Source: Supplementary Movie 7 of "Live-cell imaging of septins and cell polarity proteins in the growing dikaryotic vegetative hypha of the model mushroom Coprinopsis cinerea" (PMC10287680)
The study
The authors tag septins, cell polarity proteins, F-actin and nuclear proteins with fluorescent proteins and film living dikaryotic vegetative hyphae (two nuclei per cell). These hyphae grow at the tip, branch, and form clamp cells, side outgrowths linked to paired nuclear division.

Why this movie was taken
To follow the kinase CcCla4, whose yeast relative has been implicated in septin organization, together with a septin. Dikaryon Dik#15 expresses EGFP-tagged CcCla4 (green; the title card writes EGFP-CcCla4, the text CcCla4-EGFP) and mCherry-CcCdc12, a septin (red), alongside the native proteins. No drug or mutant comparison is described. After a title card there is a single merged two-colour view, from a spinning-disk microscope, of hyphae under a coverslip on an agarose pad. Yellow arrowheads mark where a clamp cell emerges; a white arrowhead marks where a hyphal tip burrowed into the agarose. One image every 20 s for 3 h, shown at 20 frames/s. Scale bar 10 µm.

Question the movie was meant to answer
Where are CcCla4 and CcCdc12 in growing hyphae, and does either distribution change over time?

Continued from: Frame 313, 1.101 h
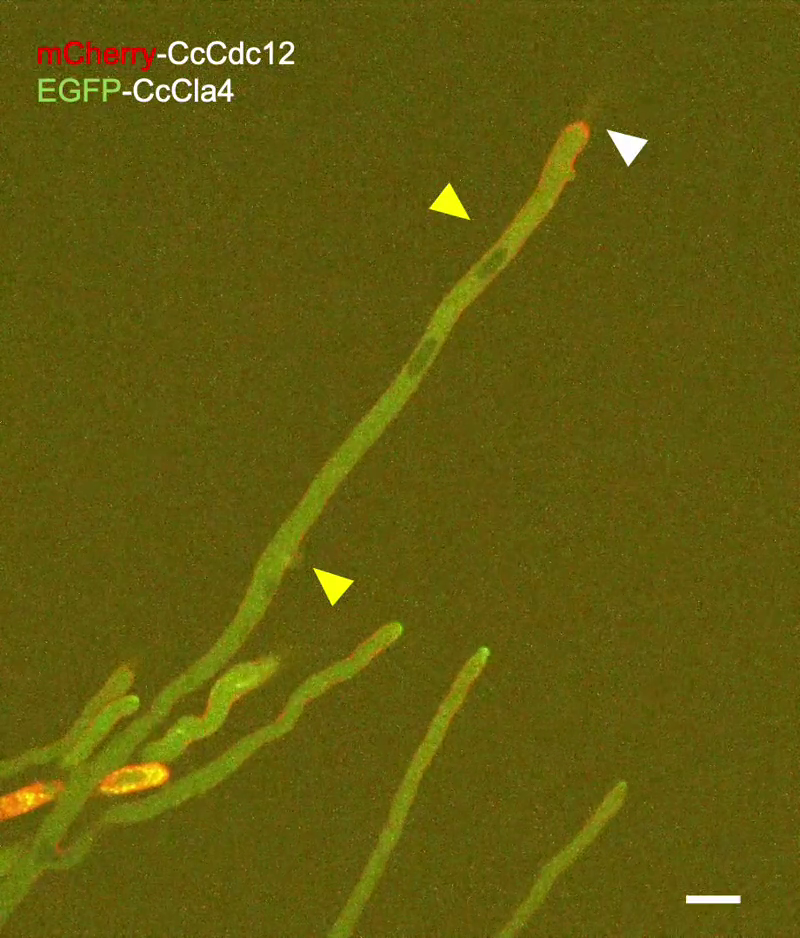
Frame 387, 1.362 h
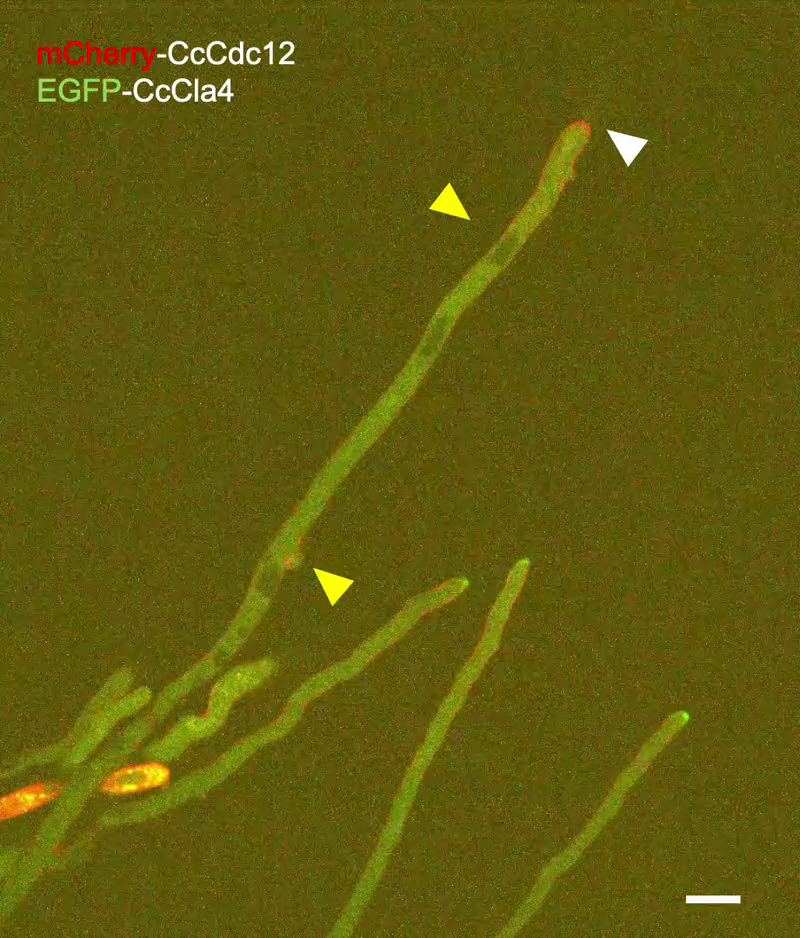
CcCla4 keeps marking the growing tips, but its caps flicker while growth continues. Both free-growing hyphae advance about 18 µm (1.1 µm/min), and the lower branch about 15 µm (nearly 1 µm/min). One free tip brightens strongly near 1.23 h while the other is weak, so this is not image-wide brightness, although local focus may contribute. Kinase binding at the apex probably turns over, and a momentarily weak cap does not mean arrest. CcCdc12 remains mostly on their flanks.

At the rear clamp, CcCdc12 gathers again into a small spot, clear by the end and within about a micrometre of where the CcCla4 focus had been, but without kinase. Septin can therefore occupy this site independently of detectable CcCla4, perhaps at the curved neck where clamp and subapical cell meet. Large excluded regions also appear behind the clamp; bright-field of what appears to be the same hypha (Supplementary Movie 13) shows rounded bodies there, so the subapical cell is probably filling with vacuoles.

The probable paired nuclei move another 2-4 µm tipward, still about 21 µm apart. The forward clamp site remains flat.

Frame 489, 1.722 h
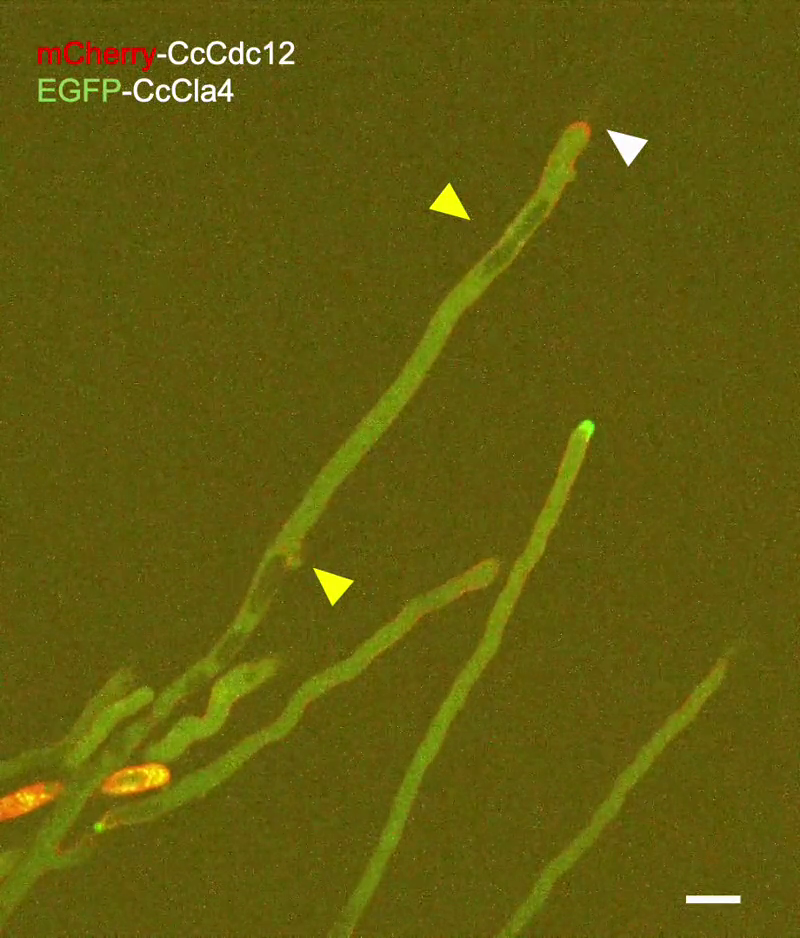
The leading hypha appears to be bringing its two nuclei together. The rear excluded region moves about 20 µm tipward and the front one about 9 µm, cutting their separation from 21 to roughly 10 µm beside the forward clamp site. In basidiomycete dikaryons, nuclei pair like this before conjugate division, so a clamp may follow here, although the flank is still flat and no nuclear marker excludes vacuoles.

The lower branch seems to be starting a clamp of its own near its base. A CcCla4 spot appears on the flank there by about 1.40 h, next to a region that excludes both proteins, and CcCdc12 strengthens beside it from about 1.6 h. By 1.69-1.72 h the kinase spot has brightened and shifted backward about 2 µm, as if carried on an outgrowth. At its far end the same branch loses its cap after about 1.52 h and nearly stops by 1.6 h, with CcCdc12 now wrapping its dome: septin occupies an apex as growth ceases.

The central free hypha advances about 28 µm (1.3 µm/min), and its CcCla4 cap brightens strongly after 1.6 h. The other free hypha also loses its cap, but a faint extension suggests it is dipping into the agarose out of focus. At the rear clamp, the CcCdc12 spot persists and stays distinct.

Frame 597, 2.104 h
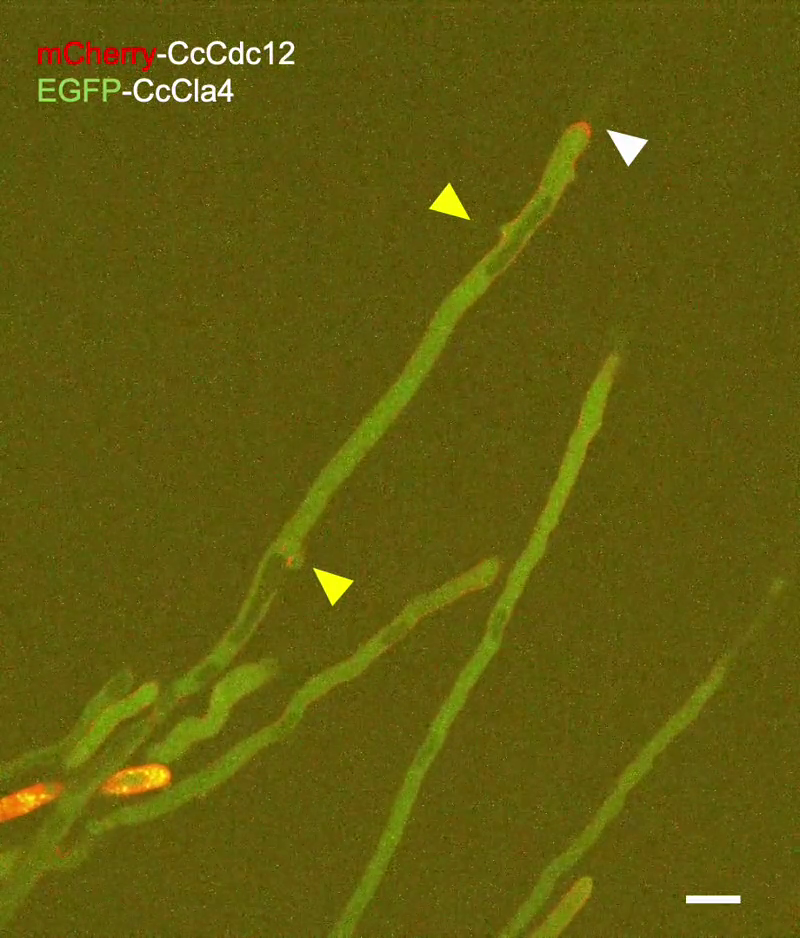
The leading hypha starts its second clamp, repeating the order seen at the first. CcCla4 gathers on the still-flat flank from about 1.74 h, peaks near 1.78 h and weakens by 1.98 h, as a small bulge with CcCdc12 at its base becomes distinct. Septin concentrates at the bulge only after the kinase patch has formed. The two excluded regions stay paired beside it, about 10 µm apart, which strengthens their reading as nuclei awaiting conjugate division. They remain visible, so mitosis has probably not begun.

The CcCla4 spot at the lower branch's base reaches the end of a small, rounded, backward-directed bulge by 1.75-1.78 h, with CcCdc12 around the neck, then fades by about 1.87 h, leaving the bulge. The excluded region beside it disappears at about the same time. This is the sequence seen at the first clamp, so it is probably another clamp, although the crowded base hides later steps.

The central hypha keeps its cap until about 1.92 h, then loses it by 1.98 h as its tip tapers into a faint extension. It is probably tilting into the agarose, so the cap may be out of focus rather than lost. A newly arrived hypha grows about 1 µm/min with a cap, then loses it and nearly stops after 2.05 h, with septin signal at its tip.

Behind the rear clamp, signal narrows to strips along the walls, as expected of expanding vacuoles, while CcCdc12 persists at the clamp.

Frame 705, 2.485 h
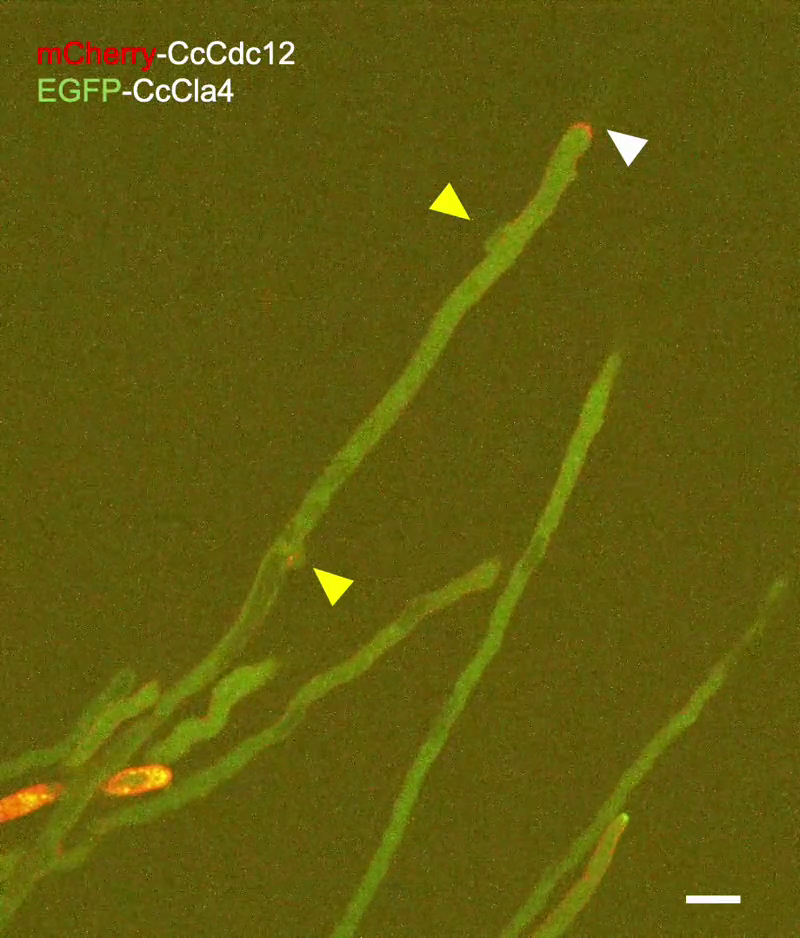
The leading hypha is now growing its second clamp backward, and CcCla4 returns for this phase. The kinase brightens to a compact spot at the bulge's rearward tip by 2.26 h, stays there at 2.36 h, dims by 2.42 h and is gone by 2.46 h, leaving a hooked outgrowth about 4-5 µm long. CcCdc12 lies mainly along the clamp's flank and base, ahead of the spot. CcCla4 therefore probably marks the clamp's growth zone, and its earlier weakening was only a lull.

The two excluded regions beside the clamp vanish together at about 2.37 h, while the kinase spot is still bright and a few minutes before it goes, the same order as at the first clamp. This suggests that mitosis begins as the clamp finishes extending, with the nuclei becoming permeable to cytoplasmic protein, but no nuclear marker confirms it. A small excluded spot begins to run tipward from the clamp region by about 2.49 h, probably the first daughter nucleus to close again. No transverse septin band has formed yet.

The hypha that had nearly stopped regains its CcCla4 cap by 2.23 h and extends at about 0.7 µm/min, so its arrest was reversible. The lower branch stays stalled and uncapped. The rear clamp keeps its CcCdc12 spot, apparently a long-lived structure.

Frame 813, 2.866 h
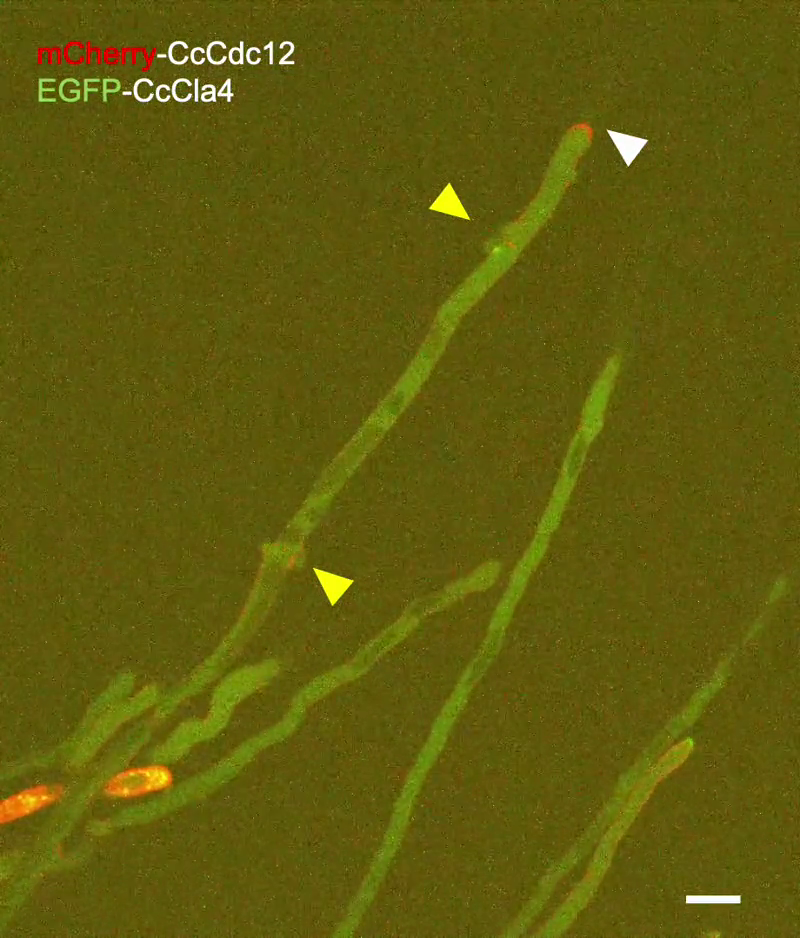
The leading hypha divides at its second clamp. Small excluded spots, probably daughter nuclei, leave the site in opposite directions: one runs about 12 µm tipward and is lost near the visible apex by 2.60 h, presumably entering the agarose, and another runs rearward at 2.50-2.55 h, then slows some 40 µm behind the clamp. A vacuole remains possible for the rearward one.

The septum follows. CcCdc12 appears on opposite walls by about 2.61 h and crosses the hypha by about 2.68 h. CcCla4 returns on the clamp side from about 2.64 h, is brightest near 2.7 h and persists, though dimmer. A second septin arm coincides with the kinase there, so as at the first clamp CcCdc12 marks both closing sites but CcCla4 only the clamp-side one, and the septal septin is visible slightly before the kinase. Fusion is not resolved.

The rear clamp site now starts a new outgrowth on the flank opposite the clamp, just behind the septum. CcCla4 gathers there by 2.65 h and weakens by 2.866 h, leaving a bulge of a few micrometres, probably a branch of the subapical cell. The older CcCdc12 spot stays on the clamp side.

The capped hypha extends about 18 µm (0.8 µm/min), with septin on its flanks. The lower branch remains uncapped and stalled.

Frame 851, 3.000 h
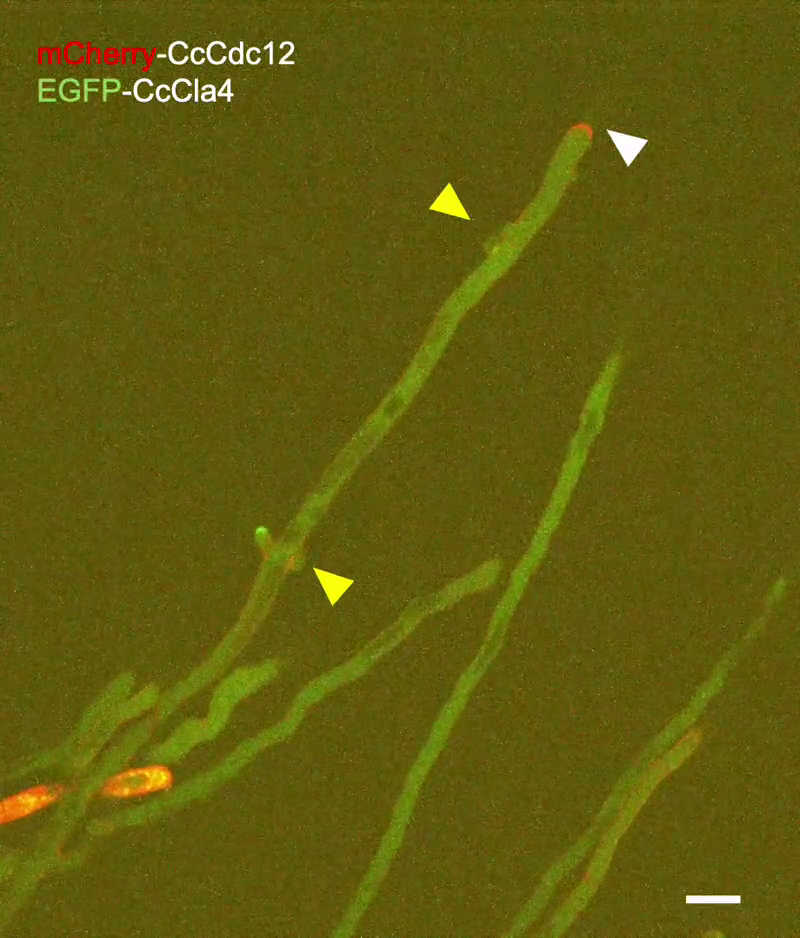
The subapical cell is turning the bulge opposite the rear clamp into a true branch. CcCla4 returns to its tip by 2.89 h and stays there as the branch extends roughly 2-3 µm tipward by 3.00 h, so the fading noted at 2.866 h was only a lull. The kinase probably re-established a growth zone there, as it did during clamp emergence. CcCdc12 now also lies along the branch base, separate from the apical kinase, while its older spot persists on the clamp side.

At the second clamp, the CcCla4 focus dims after about 2.91 h to roughly half its earlier contrast but is still present at 3.00 h, while the septin line shrinks to small remnants. Septum closure therefore seems well advanced, but the clamp-side site has not finished; at the first clamp, too, the kinase focus outlasted the transverse ring. Fusion is not resolved. The excluded oval, probably a nucleus, stays put.

The formerly capped hypha loses its CcCla4 cap and advances only about 2-3 µm, again linking cap loss to slower growth, although a dip out of focus could contribute.

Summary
The dikaryotic hypha extends at its tips and builds a clamp at each division. CcCla4 concentrates where growth is active, probably through Cdc42, while CcCdc12 lines the cortex behind the tip. Two free-growing hyphae advanced at about 1.1-1.3 µm/min with CcCla4 at their apices (0.8-1.36 h), although the caps flickered. The lower branch lost its cap after 1.52 h and nearly stopped by 1.6 h.

The leading hypha made two clamps about 1.6 h apart. At the first, CcCla4 marked the flat flank from 0.155 h and the bulge at 0.33 h. The paired excluded regions, probably nuclei, vanished at 0.39 h and reappeared from 0.49 h as fast-moving spots. A CcCdc12 septal line formed at 0.62-0.65 h, and a CcCla4 focus sharing a second septin arm on the clamp side lasted until about 1.0 h. The second clamp followed the same order: patch from 1.74 h, kinase-tipped growth at 2.26-2.42 h, regions lost at 2.37 h, septal septin from 2.61 h and kinase focus from 2.64 h. The lower branch probably made another clamp near its base (1.40-1.87 h). By 3.00 h, a CcCla4-tipped branch was growing opposite the first clamp. Clamp fusion was never resolved.

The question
The movie answers both parts fairly clearly for location and change. CcCla4 caps growing apices (0.522, 0.826 and 1.722 h), marks emerging clamps and a new branch (3.000 h), and forms a focus on the clamp side of the division site (0.826 h). CcCdc12 occupies the flanks, inward-curved sites, some slow or stalled apices, the septal ring (0.62-0.76 and 2.61-2.9 h) and the clamp-side site with the kinase. Both distributions change, CcCla4 more quickly, and they overlap only partly.

The movie answers only partly how the two relate. CcCla4 precedes outgrowth, but at septation the transverse septin appears slightly before the kinase returns, and it carries no kinase. Septin also persists at the first clamp without CcCla4. Without a mutant or inhibitor none of this shows whether the kinase organizes septins. Tips leaving focus blur cap loss: bright-field of what appears to be the same hypha (Supplementary Movie 13) shows the leading tip and two short branches still growing after their in-focus outlines stopped. The 0.819 h septin loss was an imaging failure.

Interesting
1. CcCla4 visits each fully followed clamp more than once, during outgrowth and again at the clamp-side closing site, but not at the main septum. It may serve polarity first and clamp septation or fusion later. I am fairly sure of the timing, less of the roles. A test would be rapid inhibition of an analog-sensitive CcCla4 at each phase, with membrane and wall markers to show fusion.

2. CcCdc12 persists at the leading hypha's visible apex and is a compact crescent by about 2.1 h, while the tube continues beyond it in the agarose. Septin may mark the curved membrane where the hypha entered the agarose, rather than a stopped tip. I am fairly sure; three-dimensional imaging and growth through microfabricated constrictions would test it.

3. Paired regions that exclude both proteins vanish late in clamp growth and reappear minutes later as small spots running away in both directions, the fastest at about 6 µm/min or more. Histone-marked nuclei scatter in the same way (Supplementary Movie 10), so these are probably nuclei whose envelopes become permeable in mitosis. I am fairly sure, although the slow regions in the rear of the cell could be vacuoles. Histone and nuclear-import reporters in this strain would settle it.

